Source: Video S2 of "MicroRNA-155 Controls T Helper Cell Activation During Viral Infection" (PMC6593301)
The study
The authors ask what the microRNA miR-155 does in mouse CD4+ T helper cells and in antigen-presenting cells during immunization and viral infection. They use OTII T cells, whose transgenic receptor recognizes an ovalbumin (OVA) peptide.

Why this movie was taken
It shows OTII T cells lacking miR-155 (miR-155−/−) after transfer into a CD11c-YFP mouse that itself has miR-155; a companion movie shows wild-type OTII cells. The mouse was immunized in the footpad with OVA in complete Freund's adjuvant on the day of transfer. The popliteal lymph node was removed 24 h later and imaged by multiphoton microscopy in warmed, gassed medium. Red: transferred T cells (CMTPX dye). Green: dendritic cells (YFP). Thin red lines are probably software tracks of the T cells, but the caption does not explain them. Single panel, tilted 3D view; one grid unit is 19.54 µm. The printed clock runs from about 0:36 to 19:14 (min:s). Genotype is known from the caption, not from a label in the frames.

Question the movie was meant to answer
How do T cells without miR-155 move in the lymph node, and how do they contact dendritic cells?

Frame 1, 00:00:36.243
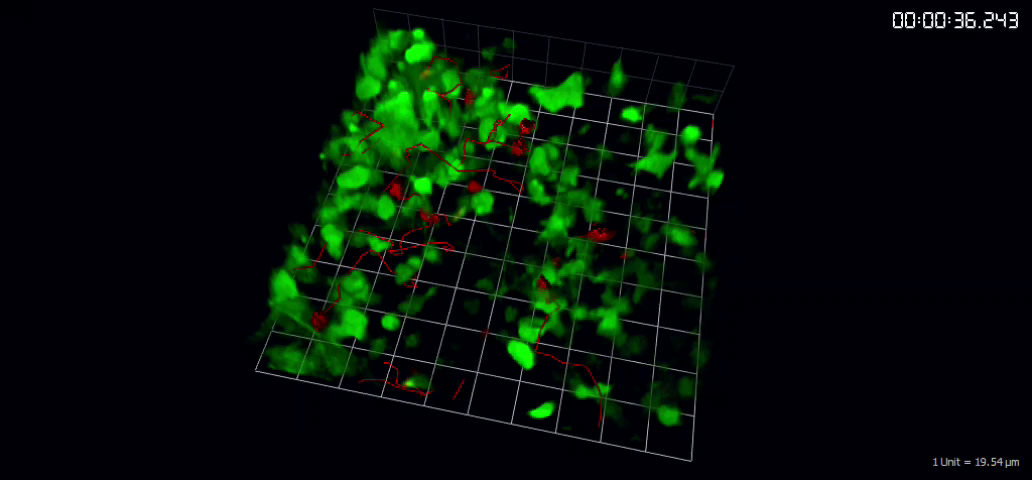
The system is a lymph node draining the immunized footpad, where CD4+ T cells search dendritic cells for their antigen. Dendritic cells display OVA peptide on MHC class II, and the OTII receptor recognizes it. In other lymph-node studies, naive T cells crawl at roughly 10 µm/min, scanning dendritic cells briefly; antigen recognition slows them into contacts lasting from minutes to hours, which support activation. miR-155 tunes many transcripts involved in T cell activation. Because the host has miR-155, its dendritic cells are competent, so the experiment probes what its loss from the T cells does to crawling and contact.

At 24 h, about ten CMTPX-labelled T cells lie scattered through a much larger YFP+ dendritic cell population, which is crowded along one side and sparser elsewhere. Several T cells, including a neighbouring pair beside the dense region, sit against dendritic cells; others lie in gaps, and one is stretched out, a shape that suggests crawling. A single projected frame cannot separate true contact from overlap in depth, or a stable contact from a passing one. The tracks already span tens of micrometres, too far for 36 s of crawling, so they probably show whole-movie paths: some fairly extended, others tightly folded.

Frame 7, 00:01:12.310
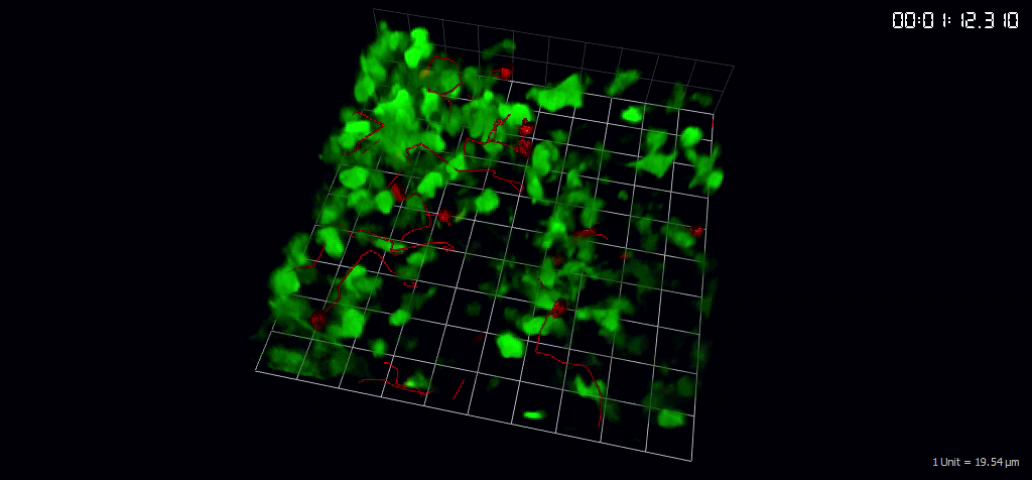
The miR-155−/− T cells are behaving in at least two ways at once: some crawl while others hold position. The clearest crawler, among dendritic cells on the sparser side, advances roughly 15 µm in 36 s, probably by actin-driven amoeboid crawling. That is about 25 µm/min, so this cell can still move fast without miR-155. Its path was already drawn ahead of it, which supports the whole-movie reading of the tracks.

The pair beside the dense dendritic region shifts only a few micrometres, and a rounded T cell at the near corner of the crowded side stays within 1 µm. Such pauses could be antigen-dependent contacts, but 36 s cannot distinguish them from brief scanning. A T cell becomes visible at the far end of the dense region as another nearby is lost, and the stretched one now shows only as a thin streak; movement through the imaged depth may explain some of this, and their identities are uncertain. Several dendritic cells also reshape or shift, so both partners influence how long a contact lasts.

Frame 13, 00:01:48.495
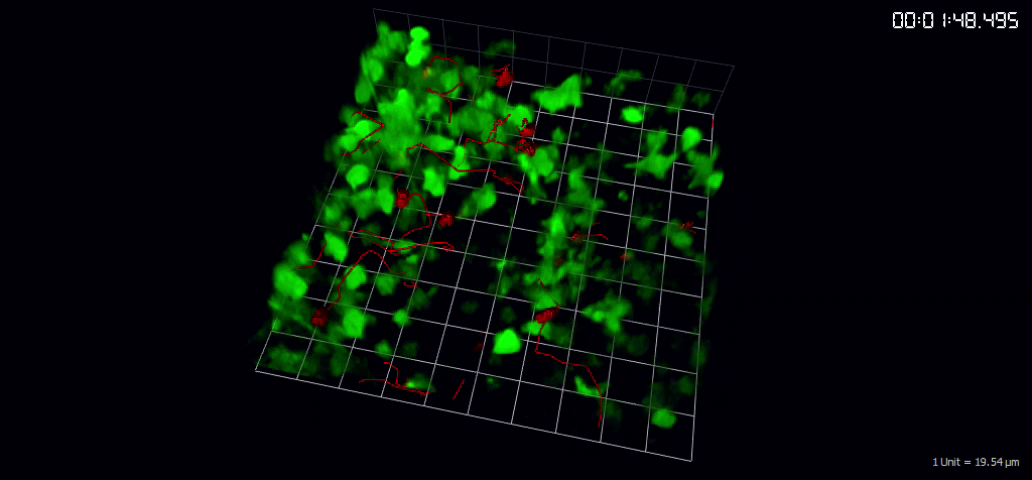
The miR-155−/− T cells remain split between crawling and holding position, and the crawling is uneven. The T cell on the sparser side, probably the fast crawler of the last interval, becomes elongated and moves about 6-8 µm along its path, roughly 10-13 µm/min, so its earlier speed was a burst. Elongation during advance fits a protruding front and a contracting rear. A streak-like T cell near the dense dendritic region instead rounds up after moving a few micrometres, perhaps as it pauses or turns.

The neighbouring pair stays beside its dendritic cells for a second interval, and the far-end T cell barely moves. More than a minute of holding makes brief scanning less likely, but does not establish antigen recognition. Another slow T cell sits near a dendritic process that still points toward it, making it a candidate contact. Nearby dendritic cells keep changing shape while these T cells hold position, so the tissue is not simply immobile there.

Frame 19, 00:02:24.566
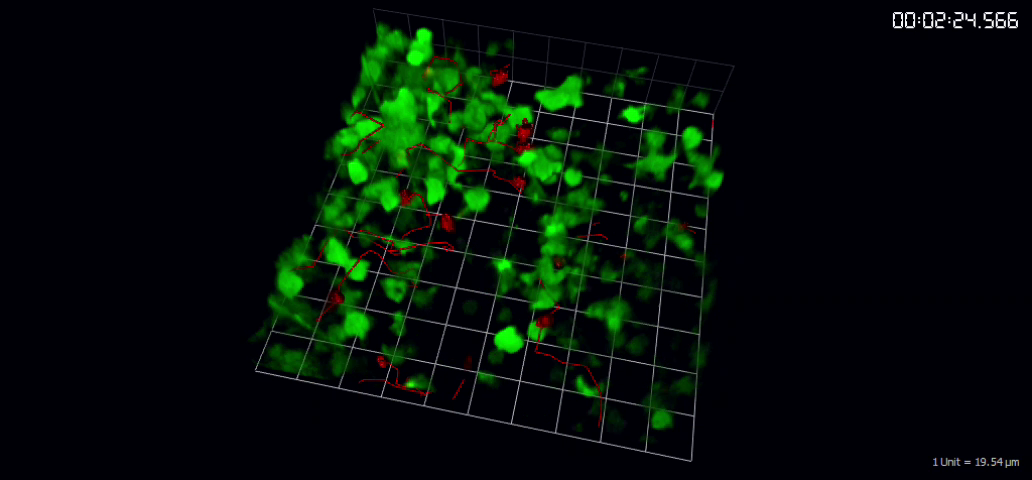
The miR-155−/− T cells keep switching between crawling and pausing, and different cells now do each. A rounded T cell at the near corner of the crowded side, still for the previous 72 s, advances about 13-14 µm along its path, roughly 22 µm/min, so fast crawling is not confined to one cell. Its long stop therefore was not permanent arrest. Meanwhile the earlier crawler on the sparser side moves only about 3 µm and rounds up beside a dendritic cell. It may have stopped for contact, or simply be pausing between bursts.

The streak-like T cell near the pair shifts about 6 µm and becomes compact, consistent with rear retraction. The pair itself holds for a third interval. The candidate contact also persists: that T cell stays in place but elongates, while its dendritic neighbour rounds yet keeps a thin process pointing toward it. Its changing shape suggests it is still probing. T cells appearing and fading elsewhere could reflect movement through depth; none can be followed confidently.

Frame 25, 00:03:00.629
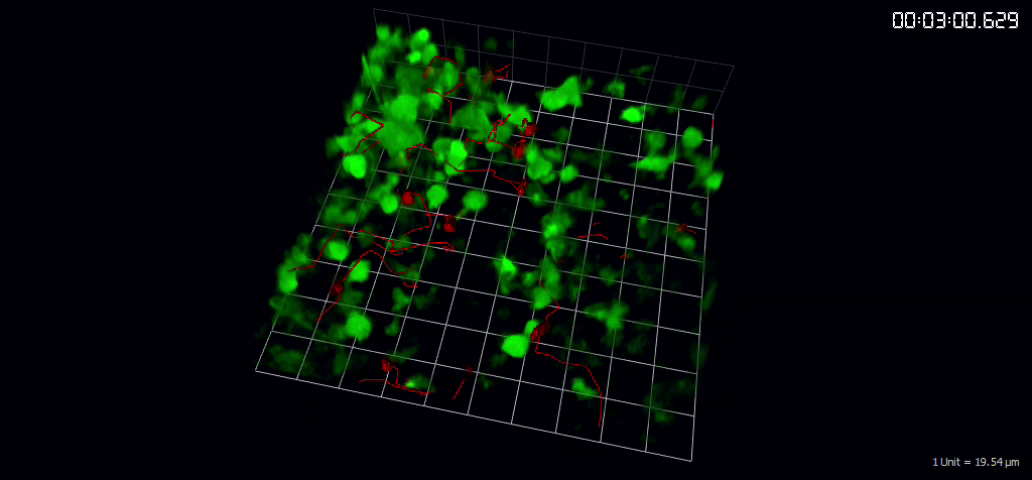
The fast crawler's stop proves brief: the miR-155−/− T cell on the sparser side stretches out again and advances about 6-8 µm along its path, roughly 10-13 µm/min. It passes close beside a dendritic cell, while a bright neighbouring dendritic cell shifts a few micrometres toward it. Such a short pause fits brief scanning or normal stop-and-go crawling better than a stable, antigen-driven contact.

The candidate contact holds, now for more than a minute: the T cell moves only 1-2 µm and changes outline, while the dendritic process still points at it. It probably continues to probe without detaching. The pair also remains beside its dendritic cells, but its members shift slightly apart, suggesting that each is anchored independently rather than to the other.

The far-end T cell, steady until now, becomes faint and drawn out; it may be starting to crawl or leaving the imaged depth. Another T cell within a dendritic cluster fades too, so its departure cannot be assumed.

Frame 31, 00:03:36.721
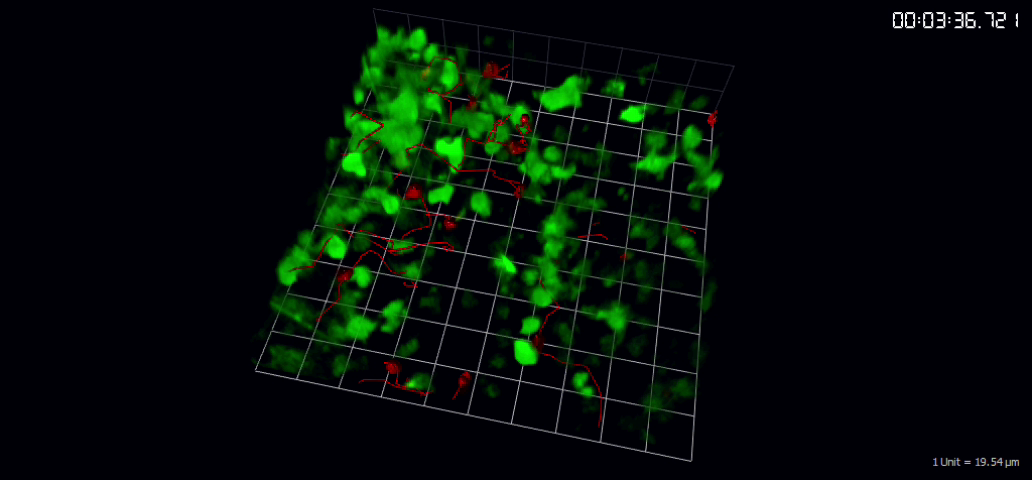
The dendritic cells are clearly helping to make these encounters. A bright dendritic cell shifts about 5-6 µm toward the former fast crawler and now lies against it in projection, while the T cell slows to about 4-5 µm of travel (7-8 µm/min) and dims. That could be the start of a contact, but depth overlap remains possible. Another miR-155−/− T cell crawls about 6 µm along its path, roughly 10 µm/min, and reaches a dendritic cell's side.

The candidate contact persists, now for nearly two minutes: the T cell and adjacent dendritic process stay put even as the dendritic cell body reshapes, suggesting local adhesion rather than two stationary cells. In the pair, one partner moves about 8 µm up onto a bright dendritic cell while the other barely shifts, further supporting separate anchoring.

The far-end T cell is compact and bright again near its old position, so its fading probably was not departure. T cells newly visible elsewhere may have entered from another depth.

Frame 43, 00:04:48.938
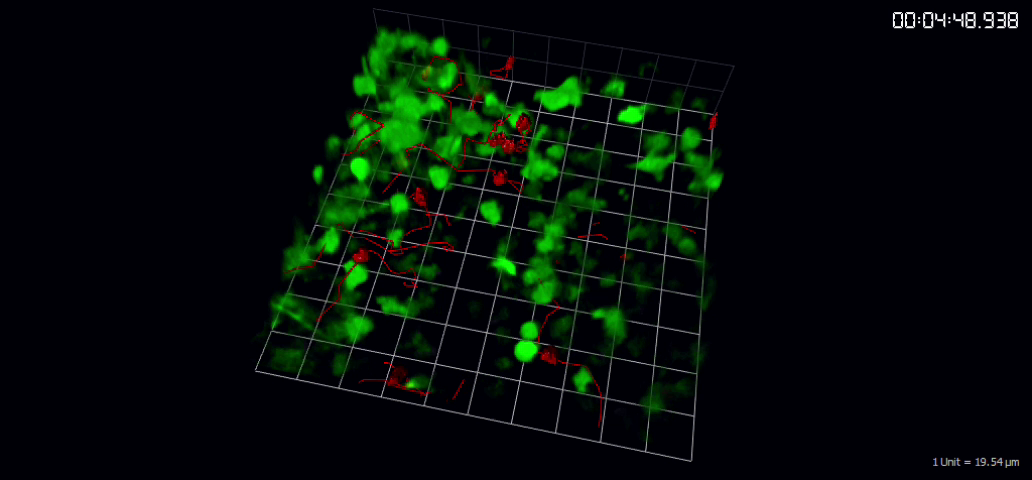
The miR-155−/− T cells are releasing some encounters while settling into others. The former fast crawler rounds the side of its bright dendritic cell and re-emerges beyond it, averaging about 7-11 µm/min, so that apparent contact seems to be slow scanning rather than arrest. The dendritic cell stays put as it rounds up.

A T cell on the crowded side covers about 11 µm in 36 s, then only 3 µm, ending against a dendritic cell that now has a lobe beside it. Braking at that spot fits adhesion or early antigen signalling, though it may be another pause.

The earlier candidate contact loses its T cell from view as the dendritic process fades; detachment and movement in depth are both possible. The pair separates: one member, from here on the holder, stays on its bright dendritic cell, while the other creeps 3-5 µm per step away from it and stretches to about 15 µm or more, with two lobes, probably one cell polarizing, though a second cell pressed against it cannot be excluded. In the sparser area, a T cell creeps down to the flank of a dendritic cell there. The far-end T cell now stretches and advances, ending its long hold.

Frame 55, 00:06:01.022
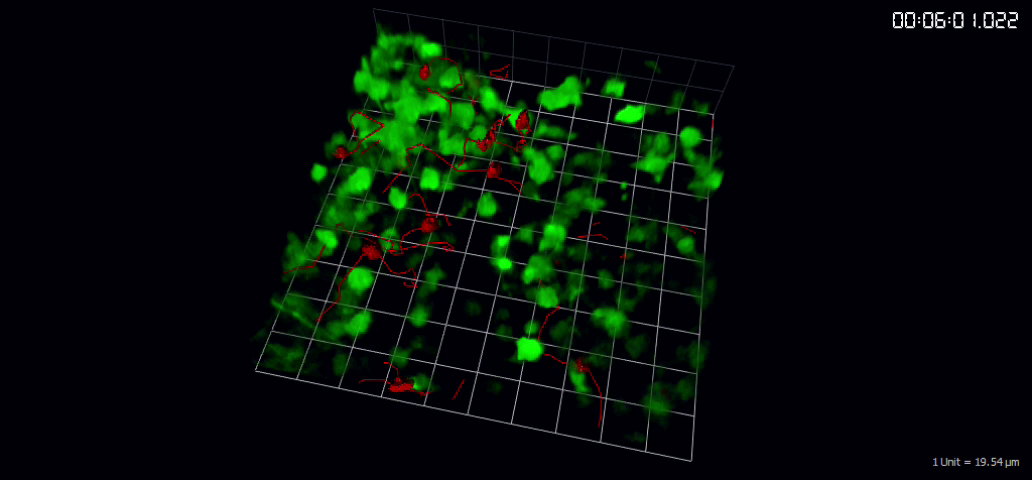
The miR-155−/− T cells are mostly releasing dendritic cells and moving on. The former fast crawler leaves its bright dendritic cell, stretching and then rounding up as it travels about 15 µm in 72 s to reach a second dendritic cell. This confirms that its first encounter was transient. Another T cell on the crowded side leaves a dendritic cell's flank in a burst of about 14 µm, then advances only about 4 µm, the same stop-and-go crawling.

The T cell that had braked beside a lobed dendritic cell drifts about 5 µm and separates as its partner rounds up, so that braking now looks like a pause rather than lasting adhesion.

The holder stays on its bright dendritic cell, shifting 1-2 µm per step, while its former partner, still elongated, crawls away at roughly 8 µm/min. The holder remains the best candidate for a stable contact, though antigen recognition is unproven. In the sparser area, a T cell spreads against the flank of a dendritic cell, a possible new contact. The far-end T cell disappears, perhaps into another depth.

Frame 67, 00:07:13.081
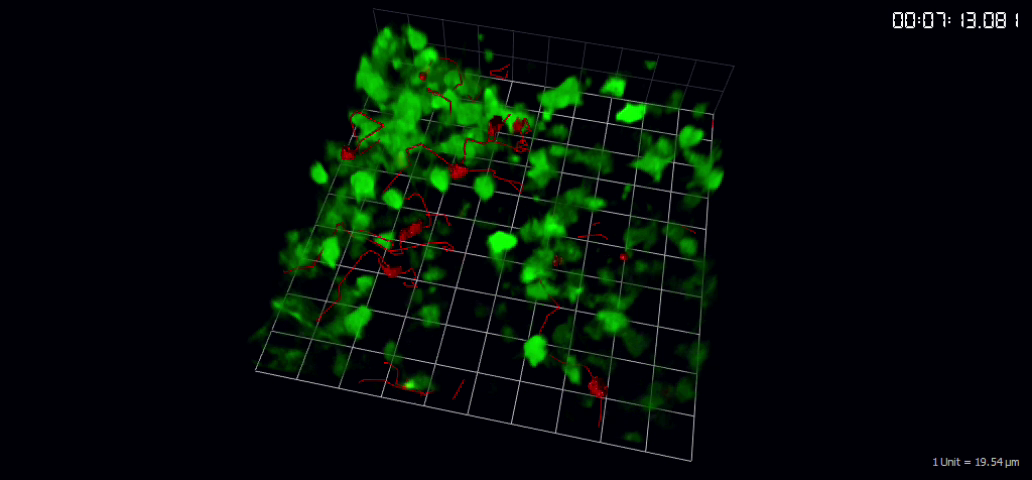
The miR-155−/− T cells keep moving by stop and go, and another dendritic encounter proves short. The former fast crawler stays beside its second dendritic cell for about 36 s, then leaves, covering about 10 µm in the next 36 s (roughly 16 µm/min). A T cell below the dense dendritic region follows the same rhythm: it elongates almost in place, then runs about 16-17 µm (nearly 28 µm/min, the fastest step so far) to the side of a dendritic cell that has itself shifted a few micrometres toward it. Elongation before the run fits polarization, probably with actin driving the front. The dendritic cell it leaves behind moves toward the vacated spot, so approach by a dendritic cell does not guarantee capture.

By contrast, the holder barely shifts on its bright dendritic cell, strengthening its case as a stable contact. Its former partner, which seemed to be crawling away, turns back toward that site, so its departure was not sustained; shared antigen or local guidance could explain this. In the sparser area, the T cell against its dendritic cell stays there for 36 s, then is lost from view.

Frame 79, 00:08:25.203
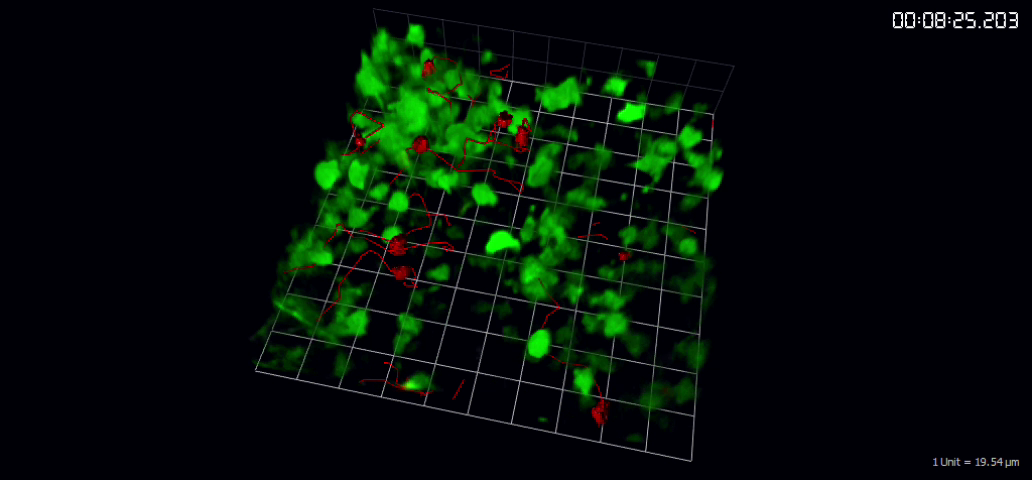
The miR-155−/− T cells are still exchanging partners, with brisk crawling in some and slowing beside dendritic cells in others. One, the recent runner below the dense region, leaves its dendritic cell's side and enters the crowd at its edge, covering about 16 µm and then 12 µm in successive 36-s steps (roughly 27, then 20 µm/min) before looking rounder.

An elongated T cell on the crowded side advances about 5-6 µm per step and rounds up against a small dendritic cell. Braking and loss of polarity there fit early adhesion, though similar stops have proved brief. Its T cell neighbour barely moves in open space, so slowing does not require visible dendritic contact.

The former fast crawler moves on by about 11 µm while a dendritic cell shifts some 8 µm in the same direction behind it, without catching it. In the cluster, the former partner is back and two T cells now flank one bright dendritic cell. The holder stretches and slides about 8-9 µm down that cell's surface without leaving it, so its hold is mobile; both behaviours fit probing of a shared antigen source, though depth overlap remains possible.

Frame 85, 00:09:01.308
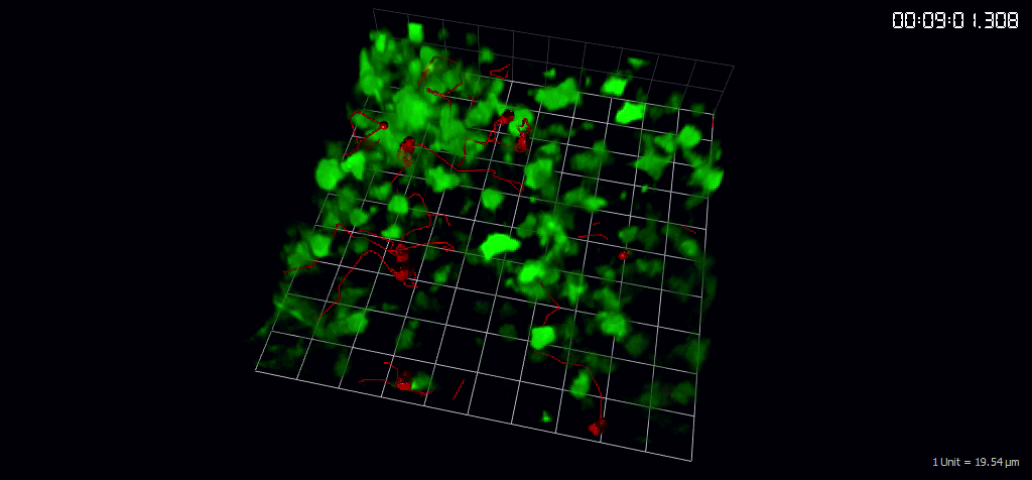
The miR-155−/− T cells keep alternating crawling with pauses, while the likely stable contact persists. In the cluster, two T cells still flank one bright dendritic cell, each shifting only 2-4 µm; the holder has slid to its lower end as the dendritic cell rounds between them. Their hold while others crawl fits adhesion, perhaps with antigen signalling, though depth overlap is still possible.

The T cell that had rounded against a small dendritic cell slips about 4 µm away toward its stationary T cell neighbour, so that braking probably did not mature into arrest. A small T cell at the flank of the dense region runs about 16 µm (roughly 27 µm/min), and the recent entrant stretches as it moves about 6-7 µm, suggesting repolarization within the crowd. The former fast crawler advances about 5-6 µm and rounds up, widening the gap from the dendritic cell behind it.

One T cell appears beside a dendritic cell in the sparser area and another is lost in the dense region; movement through depth could explain both.

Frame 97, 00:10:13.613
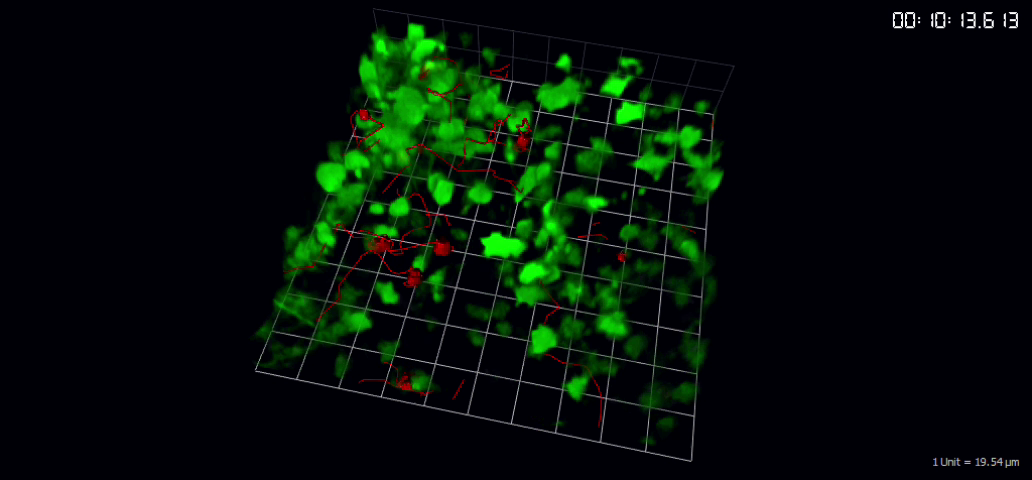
The miR-155−/− T cells are sorting further into holders and movers. At the bright dendritic cell that two T cells flanked, both hold for another 36 s, then one is lost from view. Its partner, the long-term holder, shifts only about 1 µm but now sits just below that dendritic cell with a narrow gap of a few micrometres in projection, so it stays at the site although membrane contact has become less certain. Another T cell, in a sparser area, stays against its dendritic cell throughout.

On the crowded side, the two neighbouring T cells part: one moves about 4 µm, then 8 µm onto a small dendritic cell, while the other shifts about 5 µm per step and turns. They had probably paused together without lasting mutual adhesion. A third T cell becomes visible nearby and barely moves in open space. The recent runner at the dense flank turns sharply and slows to roughly 11-14 µm/min.

The former fast crawler disappears where its track ends, probably leaving the imaged volume. The entrant smears and fades inside the dendritic crowd, so its contact there cannot be judged.

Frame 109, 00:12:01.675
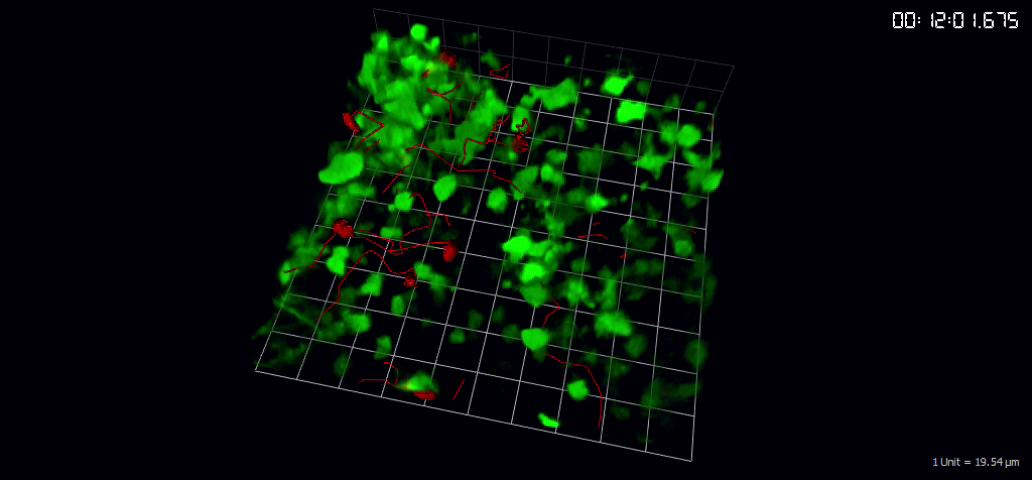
The miR-155−/− T cells continue to divide into holders and movers, and a holder need not be still. The T cell against its dendritic cell in the sparser area stays put for 36 s, then moves about 10 µm over the next 72 s to the other flank of the same cell as that cell brightens and spreads. It probably slides over the surface with its front still active, a mobile contact, though depth overlap cannot be excluded. In the cluster, the long-term holder shifts only 1-3 µm while its dendritic partner reshapes just above it, still separated by a narrow gap; it is held at the site, but a direct contact can no longer be assumed.

On the crowded side, the T cell that had reached a small dendritic cell dims as it crosses it, then emerges about 20 µm from its start (roughly 10-19 µm/min): another transient encounter. Its two neighbours barely travel, although one elongates, so they may be repolarizing. The dense-flank T cell creeps around the dendritic crowd at about 8-10 µm/min, while a T cell within the crowd becomes visible about 12 µm along a track, though its identity is uncertain.

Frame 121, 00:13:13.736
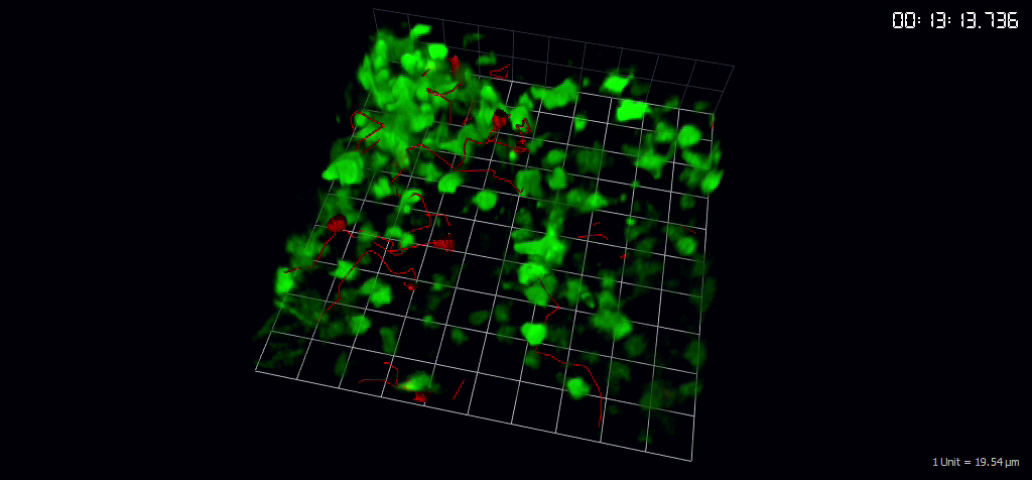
The bright dendritic cell in the cluster is probably regaining a miR-155−/− T cell. A T cell appears on the flank where the earlier partner was lost and shifts only about 3 µm over the next 36 s. If it is that partner, depth movement explains the loss better than release does, though it could be a different cell. The long-term holder slips about 5 µm, then stays within 1 µm, and dims a few micrometres below the dendritic cell, so its own contact is now harder to judge.

In the sparser area, the T cell that slid around its dendritic cell flattens and then compacts with little net travel, so this mobile contact persists.

On the crowded side, the T cell that had just crossed a small dendritic cell brakes to about 3-5 µm/min and rounds up. Its slow neighbour swings its long axis onto its drawn path and moves about 4-5 µm, consistent with repolarizing before a run. The third neighbour shrinks to a spot and the dense-flank T cell is lost from view, possibly through depth. A central dendritic cell meanwhile spreads a broad process, extending its reach without visibly meeting a T cell.

